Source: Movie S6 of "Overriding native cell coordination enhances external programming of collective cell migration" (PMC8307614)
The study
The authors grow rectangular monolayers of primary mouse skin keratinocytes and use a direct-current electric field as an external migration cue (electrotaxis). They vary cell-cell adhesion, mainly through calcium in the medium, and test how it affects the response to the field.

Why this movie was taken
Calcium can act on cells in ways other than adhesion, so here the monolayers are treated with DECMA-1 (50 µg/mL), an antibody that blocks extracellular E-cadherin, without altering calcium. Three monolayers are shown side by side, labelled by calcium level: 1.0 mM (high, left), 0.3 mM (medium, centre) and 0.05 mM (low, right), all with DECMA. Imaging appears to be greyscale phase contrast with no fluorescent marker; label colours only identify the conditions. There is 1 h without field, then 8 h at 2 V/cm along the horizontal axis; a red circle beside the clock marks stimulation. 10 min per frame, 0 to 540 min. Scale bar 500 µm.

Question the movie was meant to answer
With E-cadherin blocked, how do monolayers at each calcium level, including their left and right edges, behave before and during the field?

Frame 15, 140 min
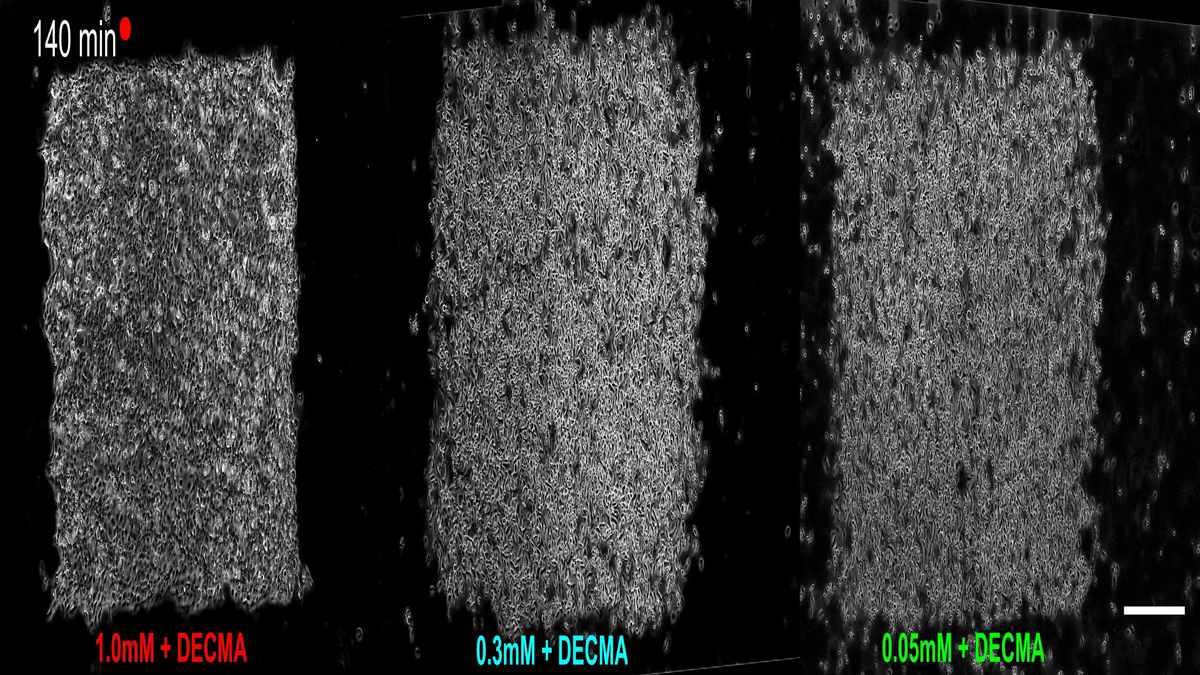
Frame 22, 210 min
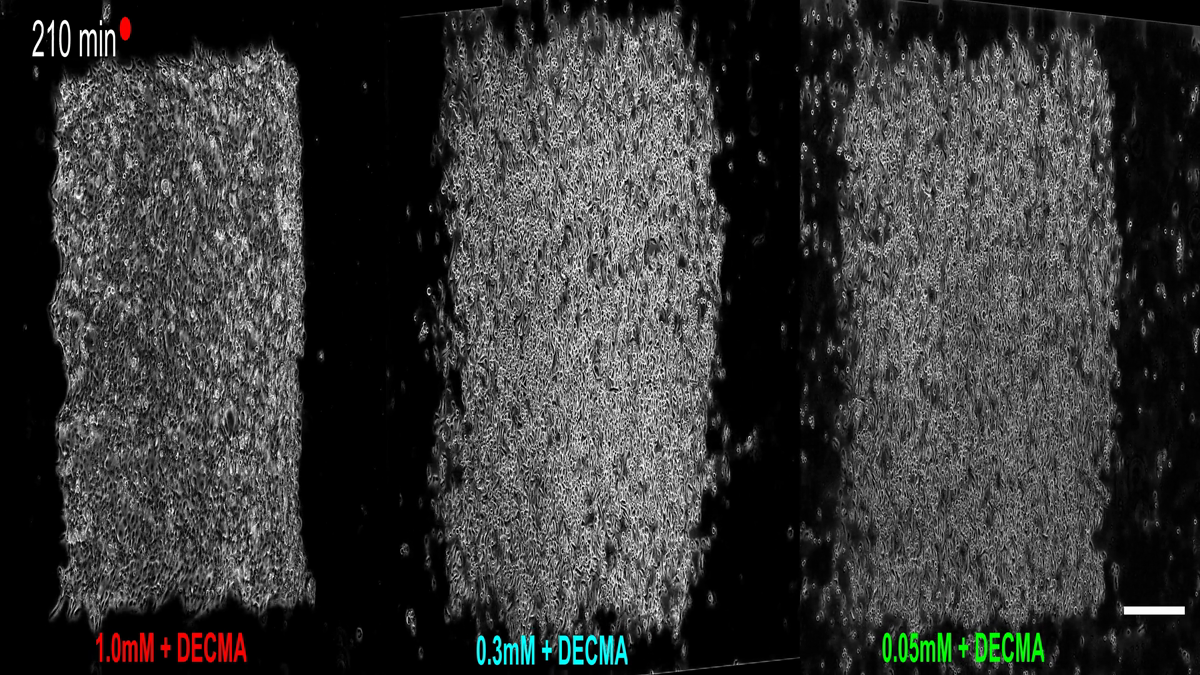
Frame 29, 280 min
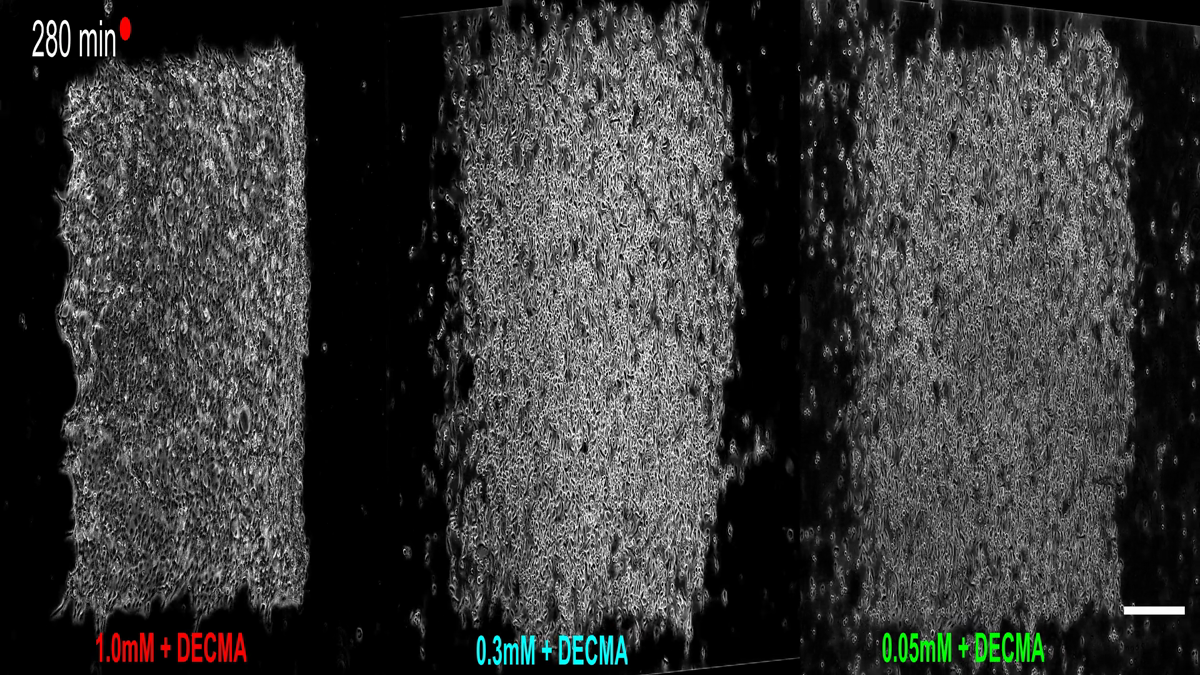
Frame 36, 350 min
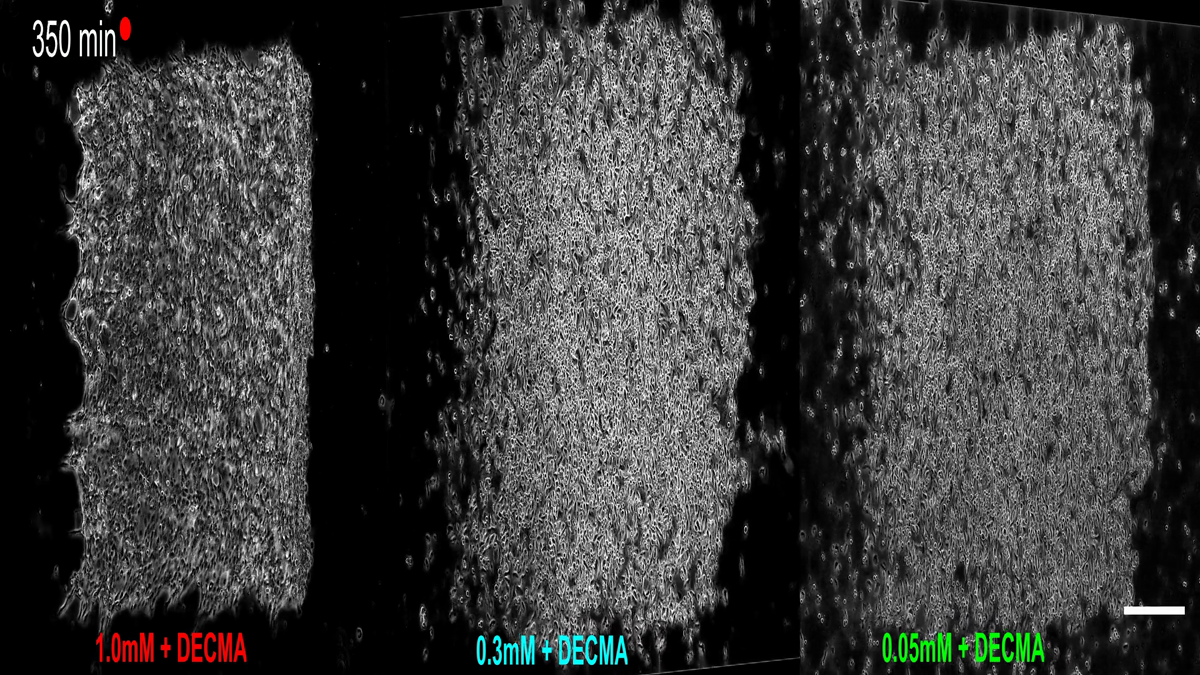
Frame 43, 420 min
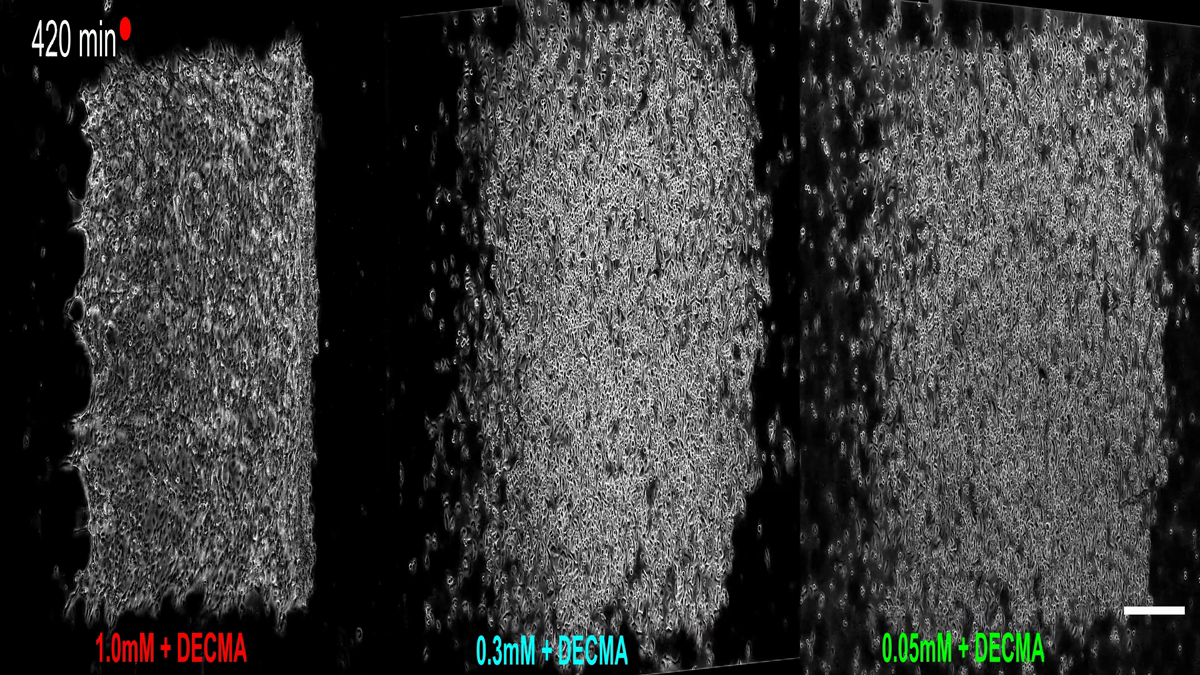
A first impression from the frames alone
The interior delivers more tissue toward the high-calcium front than front advance can absorb. My notes put the 1.0 mM interior at about 1.6 µm/min early, falling to 0.75, while the front gains only about 185 µm in total. The frames show dense streams behind the front and a modest bulge at the upper leading corner, but no matching outflow. The excess must go into tighter packing, thickening, piling up or sideways flow. A less obvious option is that the bright texture followed in the interior belongs partly to loosely attached or upper-layer cells sliding over a slower basal layer. High calcium is known to promote keratinocyte stratification. If so, the interior and the front would report different cell layers, and 'good crawling held by a margin' would need revision.

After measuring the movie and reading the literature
Skin sheet piles up behind its slow front
In one high-calcium skin-cell sheet treated with an E-cadherin-blocking antibody, an electric field moved the interior up to about 630 µm but the front only about 200 µm, so the front part of the sheet was squeezed to roughly 40% of its width; the moving texture showed no second, slower layer.

Density, thickness and cell loss in the front band could not be measured, so where the surplus tissue finally goes is untested. The motion can be stated firmly for the one 1.0 mM + DECMA sheet.

In that sheet the interior delivers more tissue towards the cathode than the front takes up, in 14 of 14 rows. The interior runs at 93-102 µm/h early and 30-52 µm/h at the end. In 8 h of field the front gains about 195 µm and the rear edge 440 µm, while mid-sheet material travels up to 630 µm. Followed material shows the rear stretched by about 1.2-1.3 and the front band squeezed to about 0.3-0.6. Projected area falls about 10%, and sideways escape is small.

The first reader's less obvious idea, upper cells sliding over a slower layer, is not supported. Bright and dark texture move together, with one correlation peak over 90 min; a synthetic second layer is detected from about 20% of image weight. The paper's tracked nuclei agree with PIV at 1.0 mM, though without DECMA. The test is weak inside the shear band, so overlap confined there remains open. Cells behind the front look smaller at true aspect, but the texture measures are mixed: fineness rises in both axes, brightness falls, and one unsqueezed low-calcium sheet also gains fineness.

Among nine stimulated sheets, one per condition, the squeeze is clear in three (1.0+DECMA, 0.3 untreated, 1.0+PCD-1), weaker in two and absent in four, including all three at 0.05 mM. It is absent in three of three unstimulated sheets. It thus goes with the field and a slow margin, not with tracking.

The source plots the ingredients: the slow front band in Fig. 4D and unequal edge travel in Fig. 4E. Its text speaks of rescued forward motion, and S7-S9 add velocity, retraction and coordination. I found no strain or mass balance. Weakly responding edges, strain maps and density profiles under a field are published for MDCK sheets. This is a new case of a known kind.

One comparison may be more. In single sheets DECMA lets the front keep up at 0.3 mM but raises the shortfall at 1.0 mM from 204 to about 440 µm (an earlier contrary 0.3 mM front value came from a truncated region). Sheet-to-sheet variation could produce this. Replicate strain maps with nuclear labels, height and a death marker would decide.

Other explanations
1. Upper cells sliding over a slower basal layer, sheet-wide: about 5%. Against: single peak with a working control; tracked nuclei match PIV in 1.0 mM (Fig. S3, a check, but without DECMA and without resolving layers). Not excluded: a faint layer below about 10-20% image weight.
2. Overlap or thickening confined to the front band, alongside compaction: about 40%. For: 2-3x squeeze, little lateral relief. Against: band stays cellular and in focus; no second speed at x=275-295, but that test is weak there (peak 0.27 at x=285; 0.10 at 9 frames).
3. Sideways escape: minor; y strain 0.006, height +3 to +10%.
4. Death or shedding at the front: about 20% as a contributor. For: EthD-1 at the retracting edge in untreated medium calcium. No marker exists in DECMA sheets.
5. Drift or tracking artefact: about 2%. Edges and interior move differently in the same frames; clean debris box static; same code finds no squeeze in 0.05 mM or unstimulated sheets.

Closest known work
Nearest opened: PMC10925272 (passages). MDCK sheets under a field: edges far slower than bulk, weaker edge sensitivity, density profiles measured and modelled. Same: slow edge plus continuity. Differs: MDCK; no calcium or cadherin-blocking comparison in the passages read.
PMC8962779 (opened, passages): the experimental MDCK source; edge versus bulk conflict and dVx/dx strain-rate maps.
PMC8307614 (source, opened): same sheets; mismatch plotted, compaction not quantified.
PMC11378474 (title and opening only): review of compressive stress, jamming and live extrusion.
Left as new: the cumulative squeeze factor behind a slow keratinocyte front, and its pattern over calcium and antibody, from one sheet per condition.

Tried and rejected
Feature counting for density: fails its control. Texture fineness as a density proxy: mixed, kept as weak support only. First debris drift test errored, redone in a check, one of four boxes usable. First cross-movie run returned nothing, replaced by a check. In a check the 0.3+DECMA region was truncated and its front value (391 µm) is withdrawn; a check gives 800 µm with unchanged interior. S1 micrometre values in a check are overstated because its scale bar is 78 px; only its stretch ratios are used. Seven searches found no printed compaction measurement for this system; most hits were seen as titles and openings only.

